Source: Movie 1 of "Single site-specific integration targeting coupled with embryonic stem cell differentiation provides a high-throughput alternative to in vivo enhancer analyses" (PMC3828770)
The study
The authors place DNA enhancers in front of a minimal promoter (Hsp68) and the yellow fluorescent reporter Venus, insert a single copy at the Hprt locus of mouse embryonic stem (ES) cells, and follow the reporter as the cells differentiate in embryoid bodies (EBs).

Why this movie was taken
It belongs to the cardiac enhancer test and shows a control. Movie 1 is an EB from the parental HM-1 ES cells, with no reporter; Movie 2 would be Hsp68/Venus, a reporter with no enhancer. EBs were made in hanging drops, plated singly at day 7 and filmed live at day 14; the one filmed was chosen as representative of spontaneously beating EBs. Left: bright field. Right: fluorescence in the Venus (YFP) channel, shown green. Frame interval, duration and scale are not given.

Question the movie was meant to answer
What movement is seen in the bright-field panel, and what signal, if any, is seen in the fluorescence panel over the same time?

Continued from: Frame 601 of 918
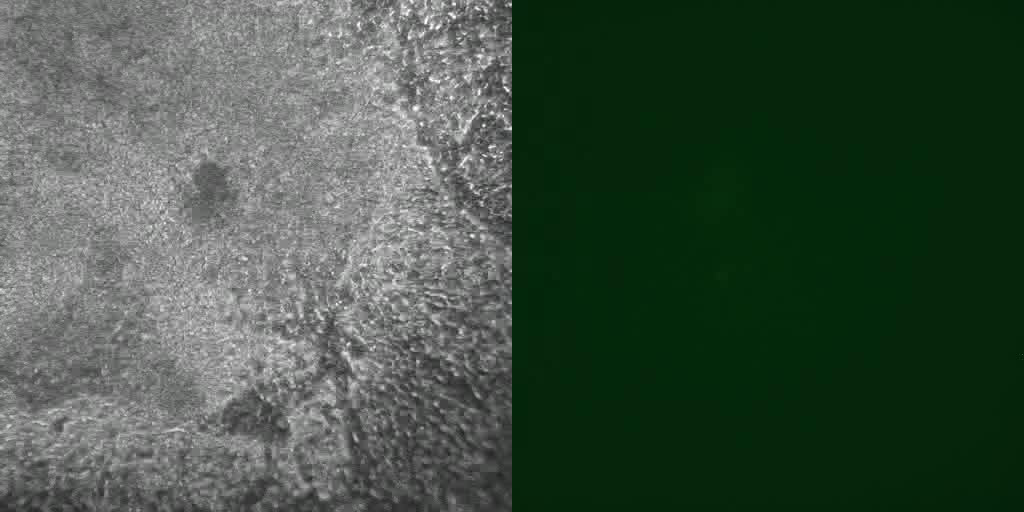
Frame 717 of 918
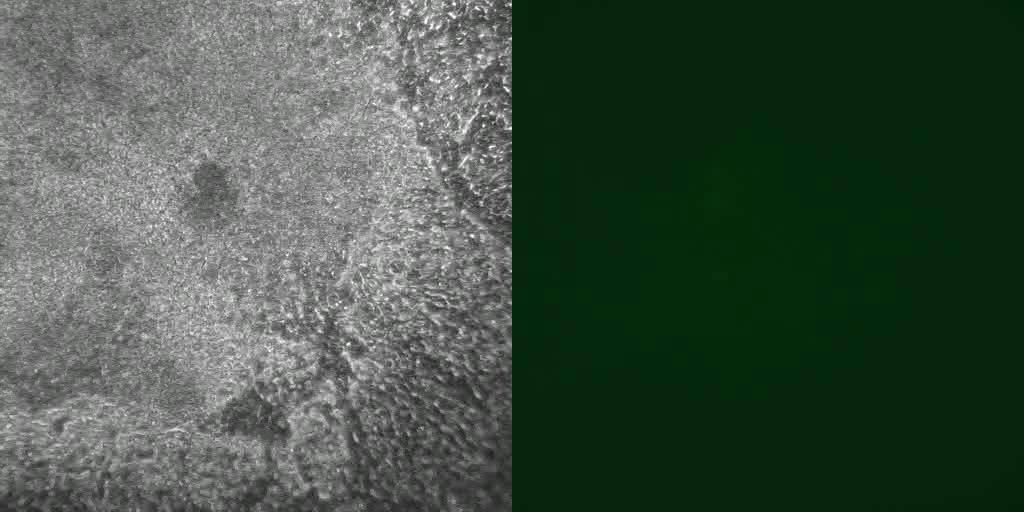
The EB keeps its rhythm, with eleven more contractions caught and the strip relaxed at the latest moment, frame 717. The last of them, around frames 703–705, moves the sheet and ridge crossing toward the far end of the strip. Softening of the crossing's bright edge at frame 717 is therefore not a twitch: the tissue is at its resting place and only fine texture has changed. Here and there two contractions lie twice as far apart as usual, which fits a beat falling between recorded images better than a skipped beat, since the rhythm resumes in step.

The Venus channel stays at background. The larger smudge still overlies the sheet's clump, while the smaller one is nearly lost among compression blocks at the end. The general glow has dimmed since the start, but the larger smudge stands out from its surroundings as much as before. The beating strip gains no signal.

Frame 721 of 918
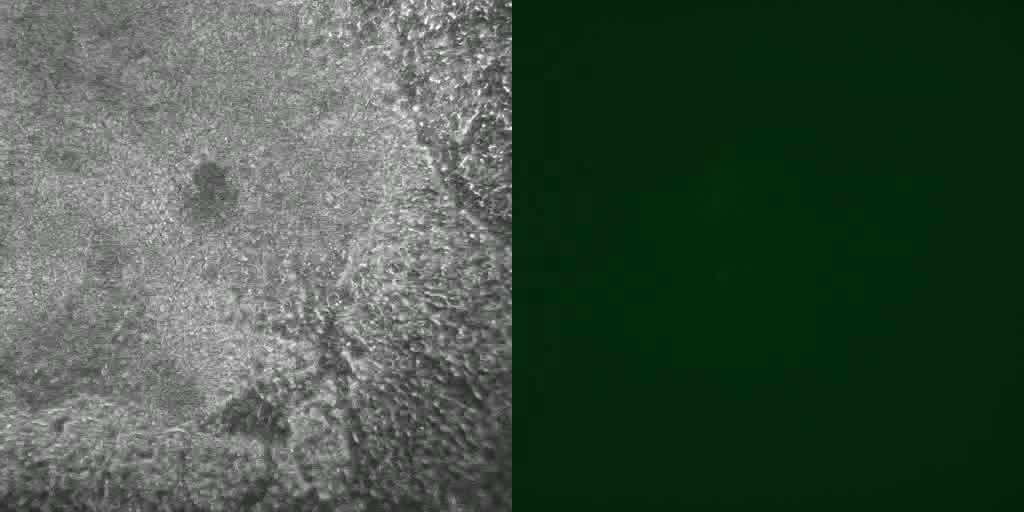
The EB completes one whole contraction and recoil in this short step. The strip is relaxed at frame 717, strongly shortened around frames 718–720, with its far end and the ridge crossing drawn toward each other, and back at its resting place by frame 721. Comparing only the first and last moments would show nothing, because the muscle shortens and relaxes in between. Such a brief twitch implies that calcium is quickly cleared after each action potential and that stretched neighbours pull the tissue back. Fine texture turns blocky at the end, but this does not affect the movement of the larger landmarks.

The Venus channel stays at background. The larger smudge remains faintly over the sheet's clump and no cells gain signal during the beat, so autofluorescence still suffices, with slight promoter leakage possible only if this is Movie 2.

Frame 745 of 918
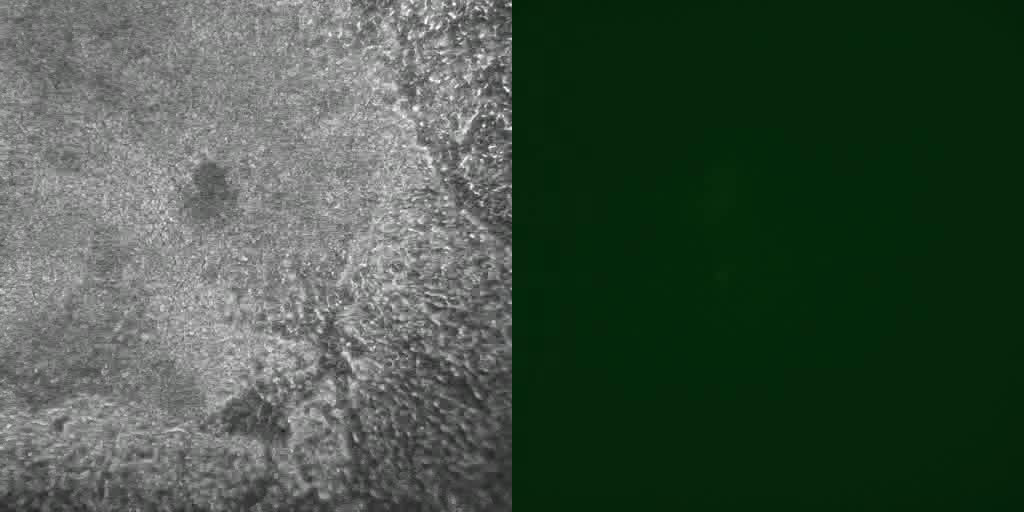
The EB contracts twice in the images caught here, around frames 733–735 and 742–744, and is relaxed at frame 745. In the first the far end of the strip is pulled toward the tissue junction. In the second this pull is stronger, and the ridge crossing and lower sheet also move toward the far end. The sheet's dark clump moves far less than either, because it lies at the strip's flank. The slight smearing of the crossing's edge at frame 745 comes with softening across the whole sheet, so it is compression; the contraction just before it has already recoiled.

The Venus channel stays at background. The larger smudge still lies over the sheet's clump, and the smaller one is slightly easier to see at the end without moving or spreading. No cells switch on detectable reporter, so autofluorescence remains the simplest source.

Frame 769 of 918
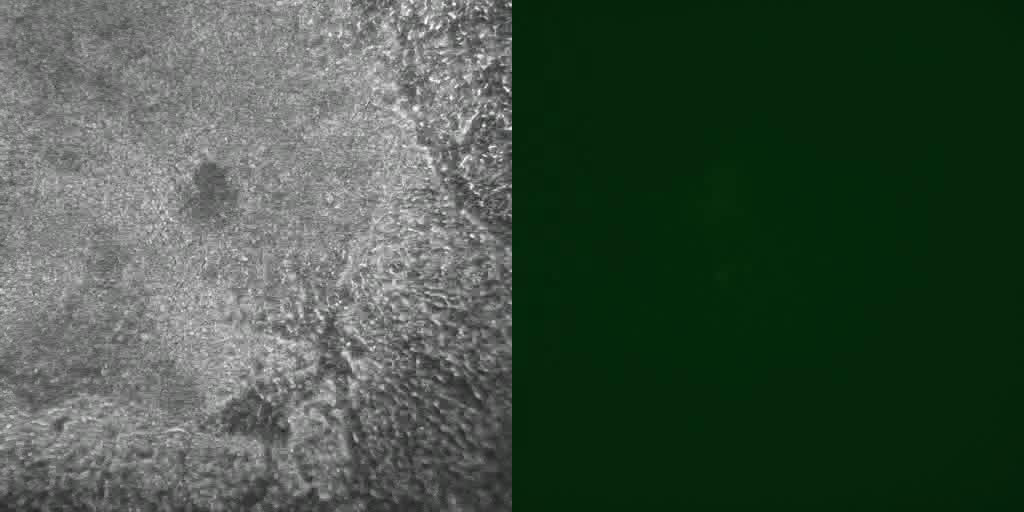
The EB contracts twice more, around frames 751–753 and 766–768, and is relaxed at frame 769. In both, the ridge crossing and lower sheet move toward the far end of the strip while the far end moves toward them, more strongly in the second. The distances covered match those near the start of the movie, so the muscle shows no obvious fatigue and the tissue no sign of detaching. Softening of fine detail at the end affects sheet and junction alike and is compression, not muscle.

The Venus channel stays at background. Both smudges remain very faint and in place, and the contracting tissue gains no signal, so autofluorescence still suffices, with constant slight Hsp68 leakage possible only if this is Movie 2.

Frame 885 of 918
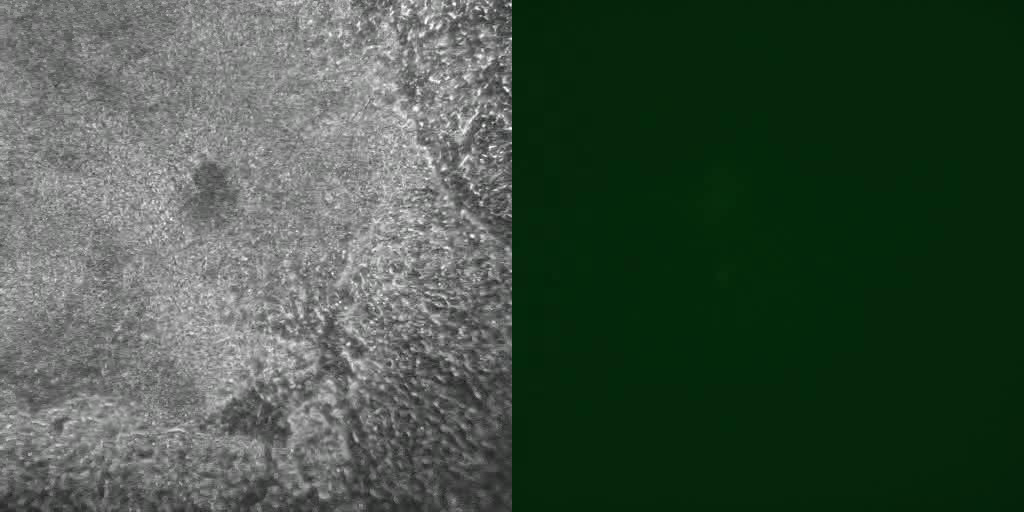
The EB goes on beating, with twelve more contractions caught; the last, around frames 880–882, has recoiled by frame 885. The broken-up and narrow forms of the ridge crossing's edge belong to tissue that repeatedly moves toward the sheet and returns, and this motion is shared by the far end of the strip, the lower sheet and, weakly, the junction clump. The contraction is therefore not confined to a few cells at the crossing. In some images the far end has moved most and in others the sheet, so parts of the strip still peak at different times within each beat.

The Venus channel stays at background. The larger smudge keeps its place over the sheet's clump, and the beating strip gains no signal, so its muscle works without detectable reporter.

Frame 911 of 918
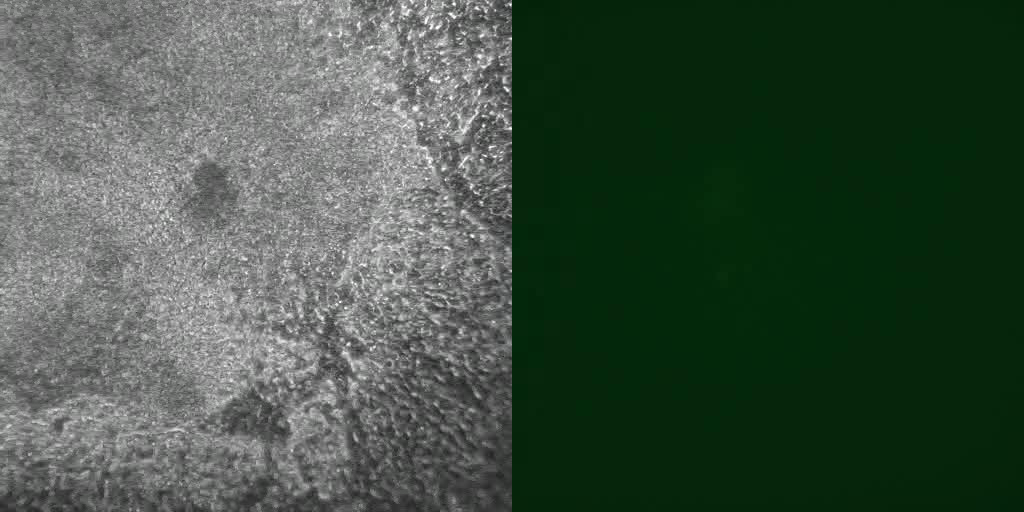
The EB contracts around frames 889–891 and, weakly, around frames 904–906, and is relaxed at frame 911. The first pull carries the sheet and ridge crossing toward the far end of the strip; the second is caught when only a little displacement is present, probably at the edge of a beat. The rhythm is thus still running almost at the movie's end. At frame 911 the crossing's dark arm looks a little more marked, but the landmarks are at their resting places, so this is texture rather than shortening.

The Venus channel stays at background, with the larger smudge faintly over the sheet's clump and no cells gaining signal. Almost at the end, no Venus-positive population has appeared in the beating tissue, as expected of either enhancerless control. Weak autofluorescence is the simplest source of the faint light.

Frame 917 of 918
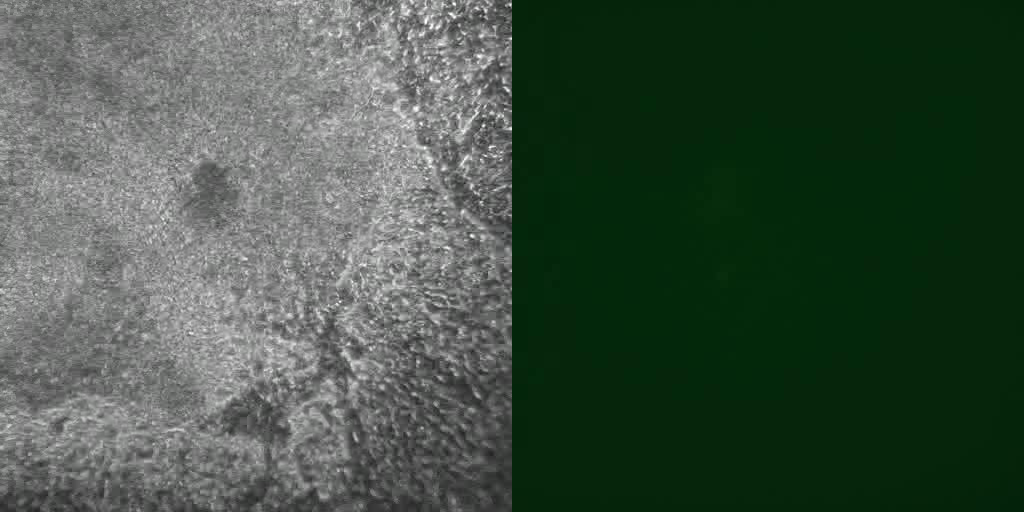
The EB ends the movie as it began, beating. One more strong contraction, around frames 913–915, draws the ridge crossing and lower sheet toward the far end of the strip and the far end toward them, and the tissue has recoiled by frame 917. Fine texture also turns blocky in this step, but compression cannot account for opposite, coordinated movement at separate places. The resting positions of the border and clumps match those at the start, so the working patch has kept its attachments through all these beats.

The Venus channel ends at background, with the larger smudge barely visible over the sheet's clump. The general glow is dimmer than at the start, probably through bleaching. No Venus-positive cells appeared, as expected of cells with no reporter or with an unassisted minimal promoter, so this beating tissue lacks detectable reporter. Autofluorescence probably supplies the faint light, but this channel alone cannot tell the two controls apart.

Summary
ES cells in an embryoid body (EB) differentiate into mixed tissues. When cardiomyocytes form, calcium entering with each action potential drives sarcomere shortening, and gap junctions let a patch beat together. Here a strip of dense, fine-grained sheet, running along the border with coarser aligned tissue, beats throughout frames 1–917. In each strong contraction the strip's far end and the ridge crossing at the tissue junction move toward each other by about 0.3% of the field width, then recoil. The junction clump and the sheet's dark clump are tugged less, while the left of the sheet and the aligned cells beyond the crossing stay nearly still. Resting positions do not drift. The Venus channel stays at background, with two faint smudges that neither spread nor brighten. No cells switch on detectable reporter, as expected without an enhancer; the smudges are probably autofluorescence.

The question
The movie answers it. For movement, the EB beats spontaneously: 99 recorded images catch the strip displaced, every one followed by recoil. Clear examples are frames 189, 337 and 431 (contracted), and frames 717–721, which hold one whole twitch. The displaced images fit a regular rhythm of about one beat per 8 frames, with some beats falling between images. The true rate cannot be given: each recorded image lasts about three frames, the real interval is unknown, and faster beating could look the same. The movements are small and brief, so widely spaced frames look still. For fluorescence, no distinct Venus-positive cells appear, including in the beating strip; the channel is heavily compressed and refreshes only about every 24 frames, so very weak signal or quick change could be missed.

The paper's other movies show the contrast. Two have bright Venus signal overlapping much of their beating tissue, as expected of the enhancer lines; one is dim and beats weakly, probably Hsp68/Venus. By elimination and file order this EB is most likely HM-1, in which the faint light cannot be Venus.

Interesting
The strip's parts do not peak together. Some images show the sheet pulled toward the far end, others the far end pulled toward the junction. Excitation may travel along the strip, or parts may relax unevenly. I am confident of the difference, not of its cause or order. Fast calcium or voltage imaging would show any wave and its starting point.

The larger smudge overlies the sheet's dark clump. Piled or dying cells there may hold more flavins or lipofuscin. I am fairly sure of the overlap but unsure of its cause. Spectral imaging and a death dye would test this.

The general glow in the centre of the field, relative to the corner, falls by roughly a third, while the larger smudge's contrast with its surroundings does not. Bleaching of the medium or of cell autofluorescence may explain it, but compression limits my confidence. Uncompressed traces under different light doses would tell.

The border separates moving sheet from nearly still aligned cells. The strip probably contains the cardiomyocytes, and the aligned tissue may be a stiff, non-muscle anchor. The mechanical difference is clear; the identities are guesses. Staining for cardiac troponin T and vimentin would identify the cells, and laser cuts would test the anchoring.

